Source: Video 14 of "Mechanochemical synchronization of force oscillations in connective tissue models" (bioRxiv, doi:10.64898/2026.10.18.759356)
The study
The authors embed multicellular fibroblast spheroids in 3D collagen gels containing 4 µm beads, film them for many hours, and work out the forces the cells apply from how the surrounding gel is displaced. They test how the matrix, cell signalling and cell-cell communication affect these forces.

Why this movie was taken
It compares spheroids made from different numbers of cells. All are primary human breast cancer-associated fibroblasts, with no drug treatment mentioned. There are four brightfield panels, labelled with the starting cell number: 4000 (top left), 16000 (top right), 32000 (bottom left) and 64000 (bottom right). There is no fluorescent marker; the spheroids appear black, and beads in the gel serve as markers of matrix movement. In this study, spheroids are usually imaged at their equatorial plane. The printed clock runs from 00:00 to 19:56, taken as hours:minutes; the caption says 20 h. The exact frame interval is not stated for this movie. Scale bar 500 µm.

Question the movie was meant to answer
How do the spheroids and the gel around them behave over time, and does this differ with spheroid size?

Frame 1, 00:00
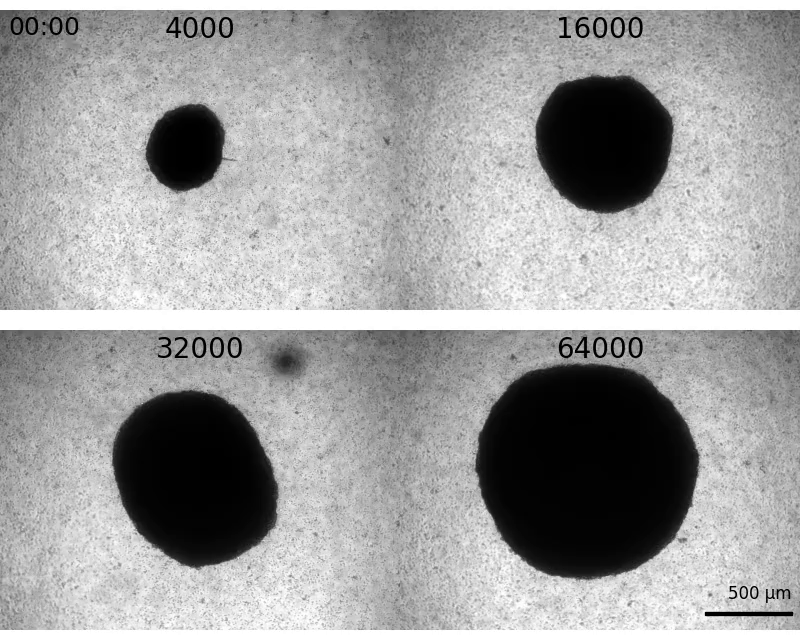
Each panel holds a compact ball of primary breast cancer-associated fibroblasts embedded in a collagen gel. Fibroblasts of this kind are known to grip collagen through integrins and pull on it with actomyosin, while cadherin contacts and cell-made matrix bind them to one another. Cells at the surface can therefore load the surrounding fibres, and because collagen fibres stiffen and align under tension, the pull can reach far into the gel. The beads sit passively in the network, so their inward movement will report contraction. The experiment asks how that collective pull, and any invasion of cells into the gel, depends on cell number.

At time zero the fibroblasts are still packed into smooth-edged aggregates, with no radial strands of cells entering the matrix. A single thin spike beside the 4000-cell spheroid may be an early protrusion or a trapped fibre. The beads are scattered without visible radial alignment, so the gel looks largely unloaded, although one frame cannot exclude existing tension. Diameters rise from roughly 450 µm to 1.25 mm, about as expected if volume scales with cell number. Surface area per cell thus falls with size, so a smaller fraction of fibroblasts touches collagen in the largest spheroid. The black interiors reflect thick, light-blocking tissue and say nothing about viability.

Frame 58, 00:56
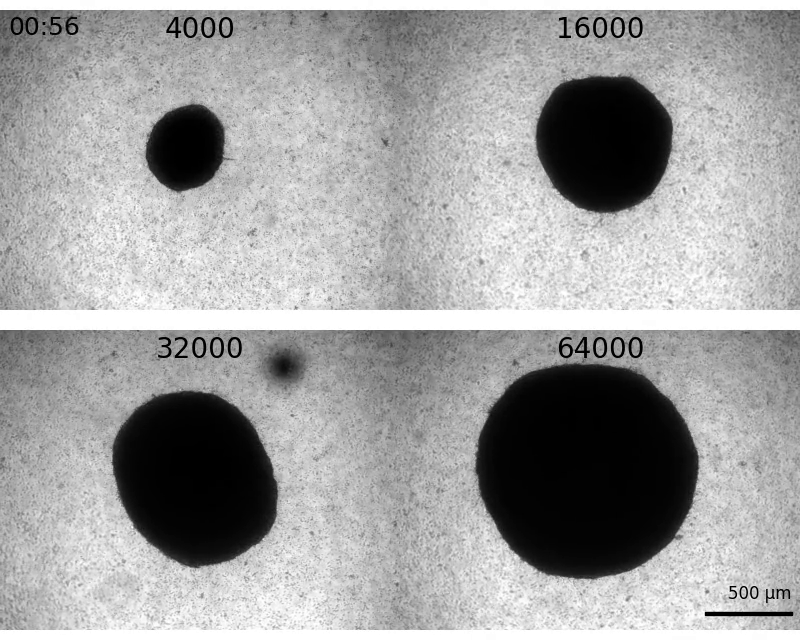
The surface fibroblasts at every spheroid size have already gripped the collagen and are drawing it inward. The beads converge on each aggregate from opposite sides, which a stage shift or drift cannot do. Within several hundred micrometres of the rim they have moved about 14 µm at 4000 cells, 19 µm at 16000, 23 µm at 32000 and 26 µm at 64000. The order already follows cell number: a wider contracting surface can displace more gel even if each patch of surface pulls no harder. The blurred object near the 32000-cell spheroid moves about 27 µm toward the cells, close to the movement of the beads, so the gel is probably carrying it; it becomes darker and slightly broader rather than sharper.

All four spheroids keep almost the same diameter, so the early pull is deforming the soft network more than compacting the aggregates. Actomyosin pulling through integrins is the likely source, though nothing here labels it. No invading strands are visible, so traction precedes invasion. The spike beside the 4000-cell spheroid has not lengthened, making a growing protrusion less likely.

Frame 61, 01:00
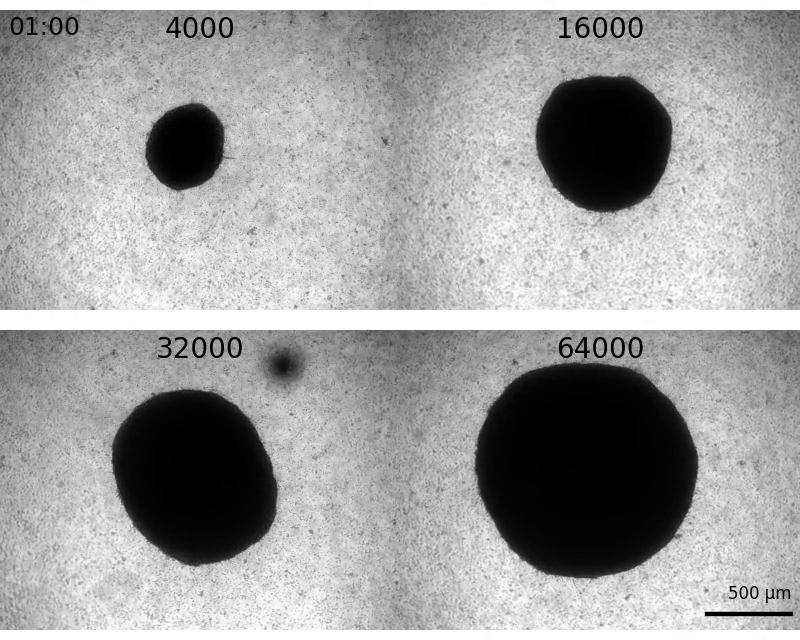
The fibroblasts keep pulling, but four minutes is too short for the gel to move more than about 1–3 µm toward them. What stands out is one abrupt step in which all four aggregates move the same way, by about 2–8 µm, with their surrounding beads. The blurred object near the 32000-cell spheroid moves with its aggregate, so the gap between them stays nearly the same. Contraction would instead draw matrix toward each spheroid from all sides, so this step is a shift of the sample or stage rather than cell traction.

The spheroids keep their diameters and smooth edges, and no strands of cells enter the gel. The spike beside the 4000-cell spheroid is also unchanged. The step does not weaken the evidence for early traction, because that rests on beads converging from opposite sides, which a common shift cannot imitate.

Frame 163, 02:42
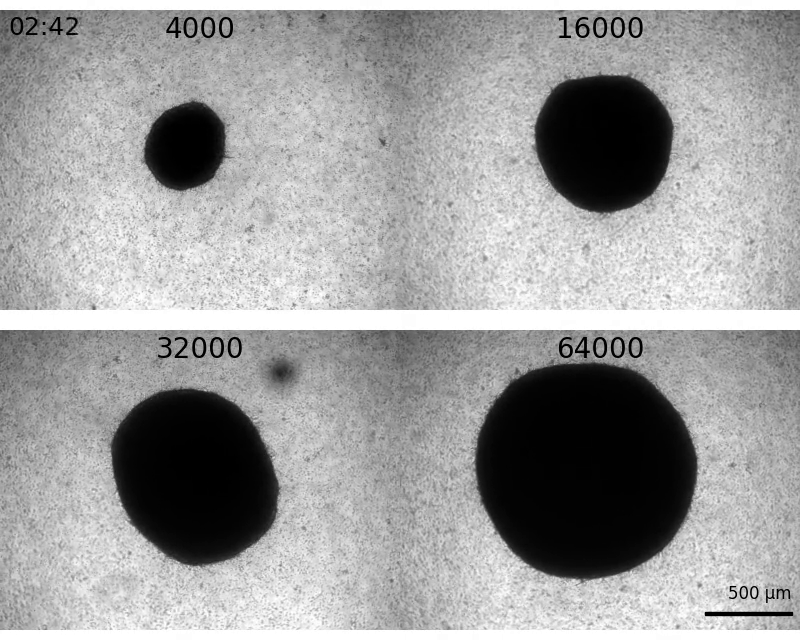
The fibroblasts are now drawing collagen inward at all four sizes, with a grip that reaches well beyond the surface cells. Since 01:00 the beads within several hundred micrometres of the rim have come in by about 23 µm at 4000 cells, 33 µm at 16000 and nearly 50 µm at 32000 and 64000. Beads close to a millimetre from the 4000-cell rim also move inward, though less, as expected if tension travels along connected collagen fibres. The blurred object near the 32000-cell spheroid approaches by about 40 µm, much like the gel beside it.

The pull also begins to falter briefly. At about 02:24 the gel around the 4000-cell spheroid moves outward by about 1 µm on all sides before being drawn in again, and a similar recoil appears at 16000 cells at about 02:32. The likeliest cause is a short, shared drop in contraction across many surface cells. Spheroids of primary luminal B breast cancer cells show synchronised twitches from about two hours in the same kind of assay (PMC7192581).

The aggregates are not shrinking: all four look slightly wider, by about 5–15 µm, and their rims have become finely fringed, most clearly at 4000 cells. Surface fibroblasts are probably extending short protrusions that grip fibres, although gathered matrix could also roughen the edge. No long invading strands are visible.

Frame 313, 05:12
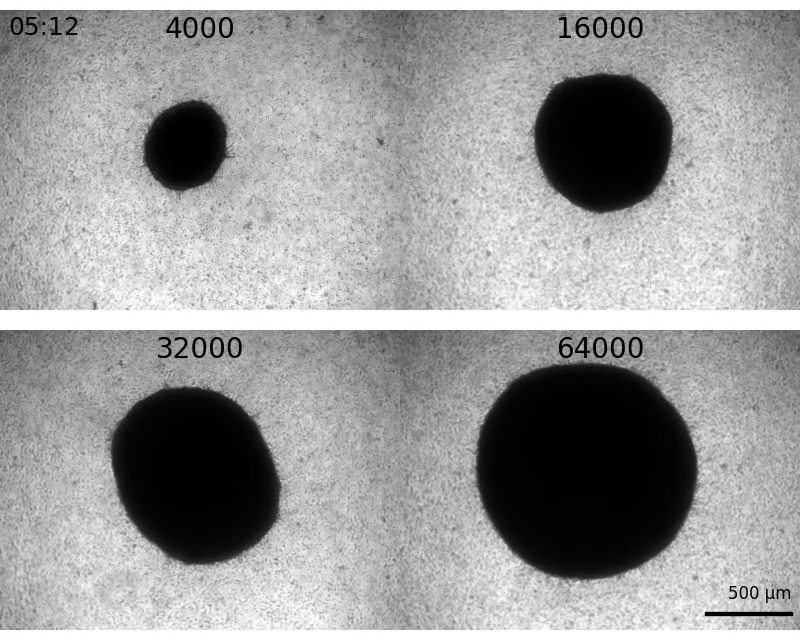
The fibroblasts settle into rhythmic pulling while their surface cells begin to extend into the collagen. Around the 4000-cell spheroid the gel recoils outward by about 2 µm every 20–25 minutes and is then drawn back in; recoils of about 1.5 µm appear at 16000 cells from about 03:14 and at 32000 cells from about 03:32, roughly half an hour apart. Each recoil reaches every visible side of the spheroid almost together, so thousands of cells must be loosening and retightening in step, either through a fast cell-to-cell signal or through tension felt via the shared matrix. At 64000 cells the inward movement fluctuates without reversing.

Traction still gains overall, by about 20 µm at 4000 cells, 33–34 µm at 16000 and 32000, and 41 µm at 64000, more slowly than before. The bodies widen slightly or hold their size rather than compacting.

Around the 4000-cell spheroid, separate spikes tens of micrometres long now radiate from the rim, and the single spike seen since the start has become a small cluster. Shorter bristles appear along the 16000- and 32000-cell edges and, less clearly, at 64000 cells. These are probably actin-rich protrusions following collagen fibres, though bundled fibres could contribute. None is yet a multicellular strand. The blurred object near the 32000-cell spheroid fades away by about 04:00; the moving beads, not this object, carry the evidence for traction there.

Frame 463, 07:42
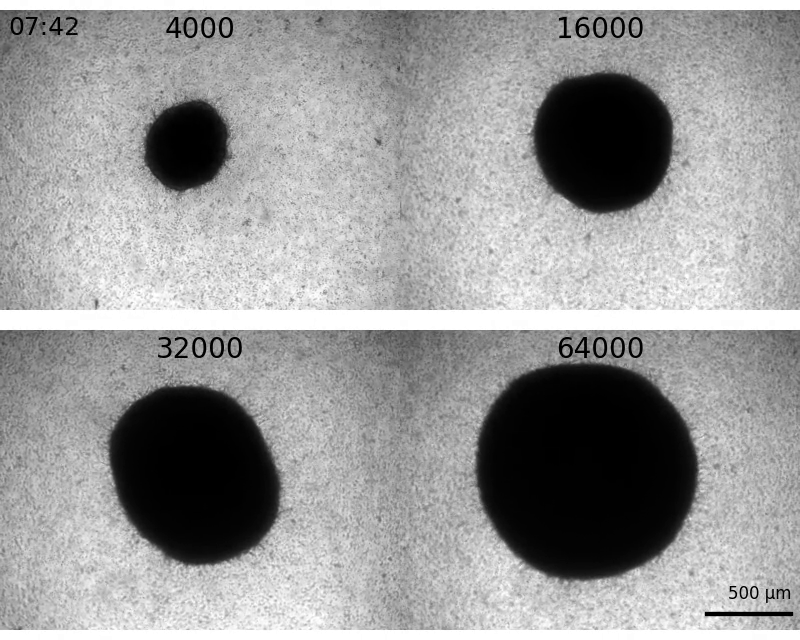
The fibroblasts keep extending into the collagen while their shared contraction pulses strengthen at 4000 cells and quicken with spheroid size. The gel around the 4000-cell spheroid recoils by about 3 µm every 20–25 minutes. At 16000 cells the rhythm is very regular, with recoils of about 1.5 µm every 20 minutes. At 32000 cells it comes about every 16 minutes with recoils mostly below 1 µm, and at 64000 cells the inward movement surges about every 12 minutes without reversing. Perhaps cells in larger aggregates relax less completely, or different regions fire slightly out of step so that their movements partly cancel.

Between pulses the gel still gains ground, about 15 µm at 4000 cells, 22–23 µm at 16000 and 32000, and 27 µm at 64000. The net pace is falling at every size, as a strained network might resist further pull.

Around the 32000-cell spheroid, short bristles gradually become a fringe of fine, roughly radial spikes, many about 50 µm long, and bristles are now easier to see at 64000 cells. Their similar reach suggests that surface cells meeting collagen drive this step, rather than total cell number. The most prominent spike cluster at 4000 cells has become shorter or less distinct, perhaps because protrusions retracted or left the focal plane. The bodies widen by about 10 µm at most, and multicellular strands are still not visible.

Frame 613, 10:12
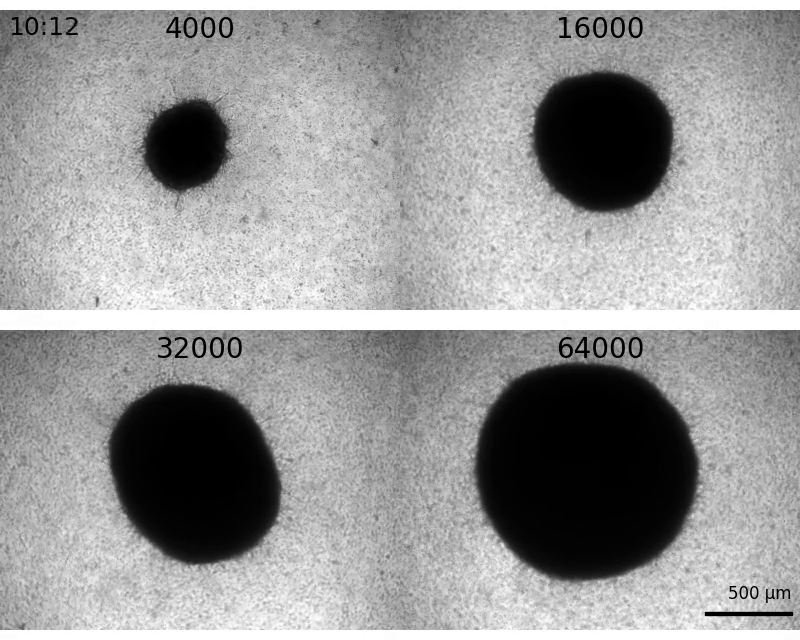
The surface fibroblasts are reaching farther into the collagen while the spheroid beneath them pulses harder, most visibly at 4000 cells. There the gel now springs outward by about 5 µm within a few minutes, then is drawn back in over the rest of a cycle of roughly half an hour. This fast recoil and slow recovery suggests that many cells lose tension almost together and rebuild it gradually. Single cultured myofibroblasts contract with calcium oscillations that cycle in little more than a minute (PMC3653915), so a slower, collective clock is probably setting this rhythm. At 16000 cells recoils of about 1.5 µm continue every 20 minutes. At 32000 and 64000 cells the inward movement rises and falls every 11–13 minutes without reversing on average.

Net inward movement is about 18–20 µm at every size. Protrusion and traction therefore continue together.

One side of the 4000-cell spheroid shows a faint radial thread at about 08:08. It becomes a distinct spike by 08:56 and reaches about 100 µm from the rim by 10:12, while more spikes appear around the edge. These are probably elongated cell fronts following tensed collagen fibres, but no thick multicellular strand is visible. The larger spheroids keep shorter fringes and all four bodies hardly change. My earlier suggestion of similar reach at all sizes now looks weaker, although blurred edges could hide fine protrusions on the thicker spheroids.

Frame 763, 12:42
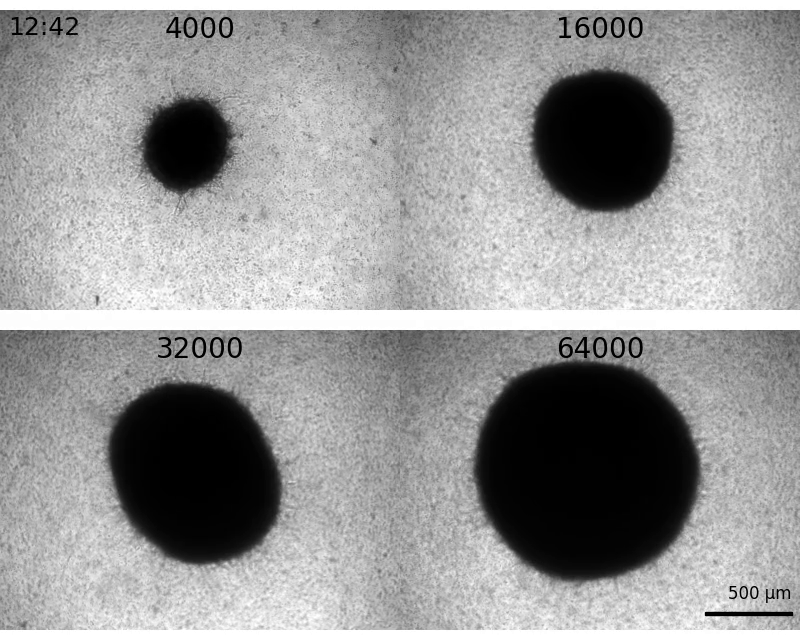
The fibroblasts of the 32000-cell spheroid change how they share their contraction: whole-spheroid pulses give way to a wave that circles the aggregate. From about 10:00 the inward pull arrives at successive sides in order, completing a lap in about 10–11 minutes. Around a rim of roughly 3 mm that is about 0.3 mm per minute, fast enough to need signalling or mechanical coupling between neighbouring cells rather than cell movement. The 4000- and 16000-cell spheroids still recoil almost everywhere together, by about 5 µm every 20–25 minutes and about 1 µm every 20 minutes. At 64000 cells the smaller, faster surges reach some sides later than others.

Net inward movement falls to about 8 µm at 4000 cells and 14–17 µm in the larger three. At 4000 cells each recoil now gives back nearly as much gel as the next contraction gains.

The surface fibroblasts are also filling out their fringe. At 4000 cells, spikes multiply around the rim, and the lower spike, single at 10:12, broadens by about 11:28 into a forked tuft about 100 µm long. Either one cell front is branching or neighbouring cells are entering the same aligned collagen track; without labels I cannot tell. The long spike on the opposite side grows fainter, probably by retracting or leaving the focal plane. The 64000-cell fringe also becomes easier to see. The 4000-cell body widens by about 15 µm, perhaps as surface cells edge outward or matrix gathers at the rim; the others change less.

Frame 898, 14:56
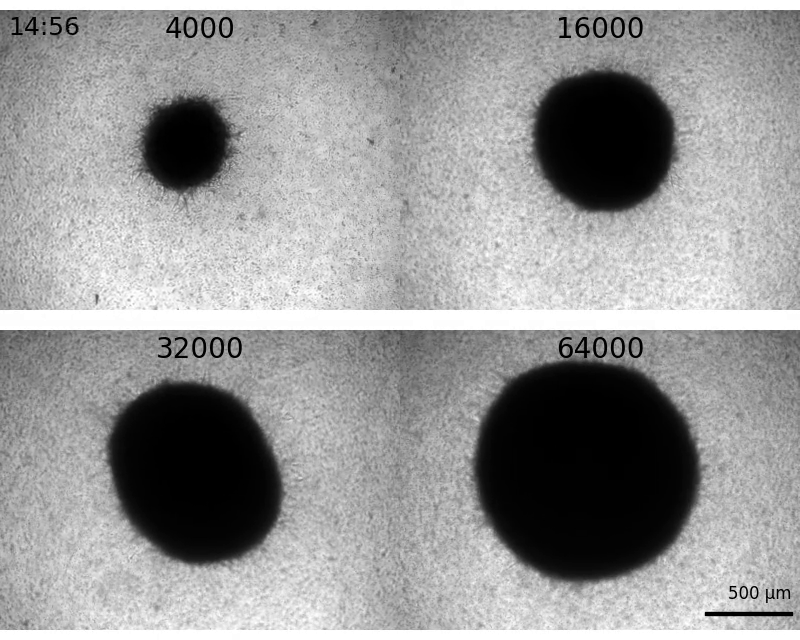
The fibroblasts keep pulsing while they remodel their fringe, and the 16000-cell spheroid is now reaching farther into the collagen. Fine spikes along one flank become longer and more separate over these two hours, some extending roughly 50–100 µm. Long protrusions are therefore not confined to the smallest aggregate, although they remain easiest to resolve there. The 64000-cell fringe also looks slightly more distinct.

At 4000 cells, protrusions appear to turn over rather than simply accumulate. A branched spike grows out from the side of the rim, while the forked lower tuft narrows to one main spike of similar reach. Probably some cell fronts lose their grip and retract while others hold onto tensed fibres, although a branch could also have left focus. The protrusions persist through recoils of 4–5 µm every 20 minutes or so, so adhesions evidently survive the repeated unloading.

The 16000-cell spheroid keeps its 20-minute rhythm with recoils of about 1 µm, and contraction still circles the 32000-cell spheroid about every 10–11 minutes. Net inward movement is about 10–12 µm at every size, well below the pace of the first hours, so the slowing is general. All four bodies keep nearly the same size, with no thick multicellular strands.

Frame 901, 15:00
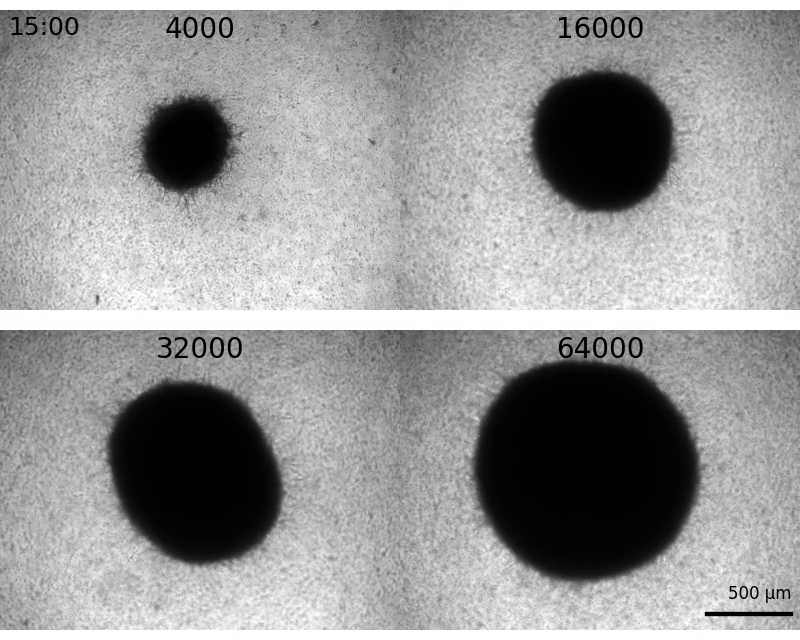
The 4000-cell spheroid is caught letting go of the gel. Between 14:56 and 14:58 the beads around it spring outward on all sides by about 3 µm, finishing a recoil that had just begun, and by 15:00 they have started to creep back in. The movement is about half as large near a millimetre from the rim, as expected if the relaxation begins at the cells and passes outward through the collagen. Such a fast, all-round release fits many fibroblasts losing tension together; cells crawling outward would be far slower. The larger spheroids show nothing comparable in these four minutes, so each aggregate keeps its own rhythm.

A separate jump follows by 15:00. The 4000-cell aggregate, its spikes and its beads shift together by about 5–6 µm one way, and the 16000-cell spheroid steps about 7 µm the opposite way with its fringe. These whole-field steps fit small positioning errors at each imaging site rather than contraction or migration.

All four bodies keep their size, and the forked spike and lower tuft at 4000 cells hold their shape. Contraction therefore changes within minutes, whereas protrusion turnover takes longer.

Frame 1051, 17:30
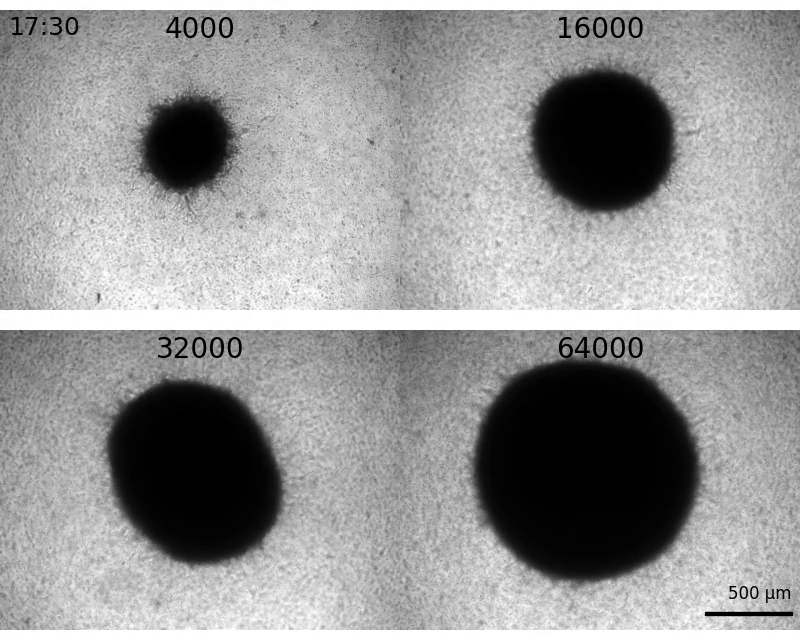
The surface fibroblasts are sending longer, more separate extensions into the collagen while the spheroids keep pulsing. At 4000 cells, a thin, slightly oblique thread emerges from the forked spike on the flank, becoming distinct by about 16:40 and reaching roughly 150–200 µm from the rim by 17:04–17:30. The lower tuft persists but thickens and darkens along its length, perhaps because a cell body is moving into the protrusion. The thread could also include bundled collagen that tension has aligned into a track.

The 16000-cell spheroid now has a distinct spike reaching about 150 µm out on one flank, and fringes at 32000 and 64000 cells become slightly clearer. Long extensions therefore depend on more than being in the smallest aggregate, although blurred edges still limit comparison.

Contraction remains rhythmic. The gel recoils by about 5 µm roughly every 25 minutes at 4000 cells and by about 1 µm every 20 minutes at 16000, while the wave still circles the 32000-cell spheroid in about 10 minutes. Net inward movement is small, about 6 µm at 4000 cells and 8–13 µm in the larger three. The smallest spheroid is therefore approaching a balance in which each recoil is barely overtaken by the next contraction. All four bodies keep their size.

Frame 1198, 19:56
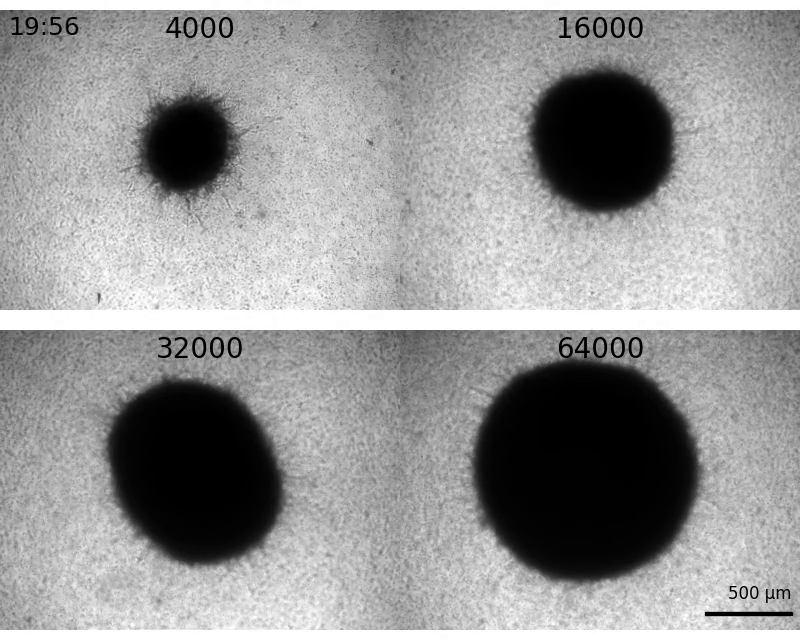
The surface fibroblasts are now extending farther into the collagen while their spheroids stay intact. At 4000 cells, the oblique flank thread darkens and lengthens to roughly 200–250 µm from the rim by about 18:44, then largely holds. The lower tuft opens into a splayed branch reaching about 150–200 µm, and more spikes fill the rim. Elongated cells are probably moving into tracks of tensed collagen, perhaps with followers, but no broad multicellular strand is clear. The flank spike at 16000 cells also reaches close to 200 µm, and the 64000-cell spheroid gains distinct spikes on one flank, some about 100 µm long. Long extensions thus occur at several sizes, though they are most numerous at 4000 cells; thick, blurred edges bias that comparison.

The 4000-cell spheroid has not stopped working, even though its gel makes almost no net progress. The beads still recoil by about 5 µm every 20–25 minutes and are pulled back each time, so the cells are holding tension and repeatedly releasing and restoring part of it. At 16000 cells the regular recoils stop after about 17:56, leaving a slow inward creep; the cells may have lost synchrony. At 32000 cells the circling wave continues, though weaker. The larger three still draw gel in by about 5–8 µm, and all four bodies keep their size.

Over 20 hours, the gel near the rim has moved inward by about 115 µm at 4000 cells, 165 µm at 16000, 185 µm at 32000 and 210 µm at 64000. Matrix movement therefore came before clear extension and was larger around larger spheroids.

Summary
Surface fibroblasts in each spheroid probably grip collagen through integrins and pull with actomyosin, while connected fibres carry the load outward. Gel already converged on all four spheroids by 00:56, before clear extension. Over 20 hours, beads near the rim moved inward by about 115, 165, 185 and 210 µm at 4000, 16000, 32000 and 64000 cells, fastest at first and slowing throughout.

The pull is rhythmic. From about 02:24 the gel around the 4000-cell spheroid recoils outward for a few minutes and is drawn back, with recoils growing from 1–2 µm to about 5 µm every 20–30 minutes. Rhythms are faster in larger spheroids, about every 20 minutes at 16000 cells and about 10–16 at 32000 and 64000, but weaker. At 32000 cells, synchronous pulses give way at about 10:00 to a wave circling the rim every 10–11 minutes. At 16000 cells regular recoils stop after about 17:56.

Spikes were clear at 4000 cells by 05:12 and all sizes had protrusions by 07:42. They turned over and lengthened, to 200–250 µm at 4000 cells. The bodies widened by about 55 µm at 4000 cells and 20–50 µm in the others, partly perhaps from denser or blurred rims. No broad multicellular strand was clear.

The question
The movie answers this for gel movement, rhythm and extension. Gel moves inward at every size, more around larger spheroids (visible by 00:56), and nearly stops net movement at 4000 cells by 19:56 although pulses continue. Pulses are slow, large and synchronous in the smallest spheroid, and faster, smaller and less synchronous in the largest. Spikes are most numerous at 4000 cells, though one at 16000 reaches nearly 200 µm. Blurred edges bias that comparison, and each size is one spheroid.

Force needs more than movement. For equal contractile pressure, gel displacement should grow with spheroid radius (PMC7192581). Here displacement relative to the starting radius falls from about one half to one third, which suggests lower pressure but, over a much larger surface, greater total force. The authors' companion pressure map of what appear to be these same spheroids agrees: near 10 h it shows more than 1000 Pa at 4000 cells and roughly 500 Pa at 64000. Replicates are needed.

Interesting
First, thousands of fibroblasts relax and contract together. Similar twitches occur in spheroids of primary luminal B breast cancer cells (PMC7192581). The movie shows the shared timing, not the signal; calcium passed between cells, or tension felt through integrins, could carry it. Calcium imaging with gap-junction or stretch-channel blockers would separate these. I am confident of the pulses, unsure of their cause.

Second, the 32000-cell spheroid switches to a circling wave at about 0.3 mm per minute. Perhaps its rim is long enough for a wave to return after the cells have recovered, whereas a smaller spheroid fires nearly at once. I am fairly sure of the rotation, although its top is not measured, but it is a single spheroid. Replicates and a local laser cut across the rim would test it.

Third, the dark bodies widen while matrix is drawn inward. Surface cells may be spreading outward, or gathered collagen and crowded protrusions may darken the rim. Nuclear labels with collagen reflection imaging would separate these.

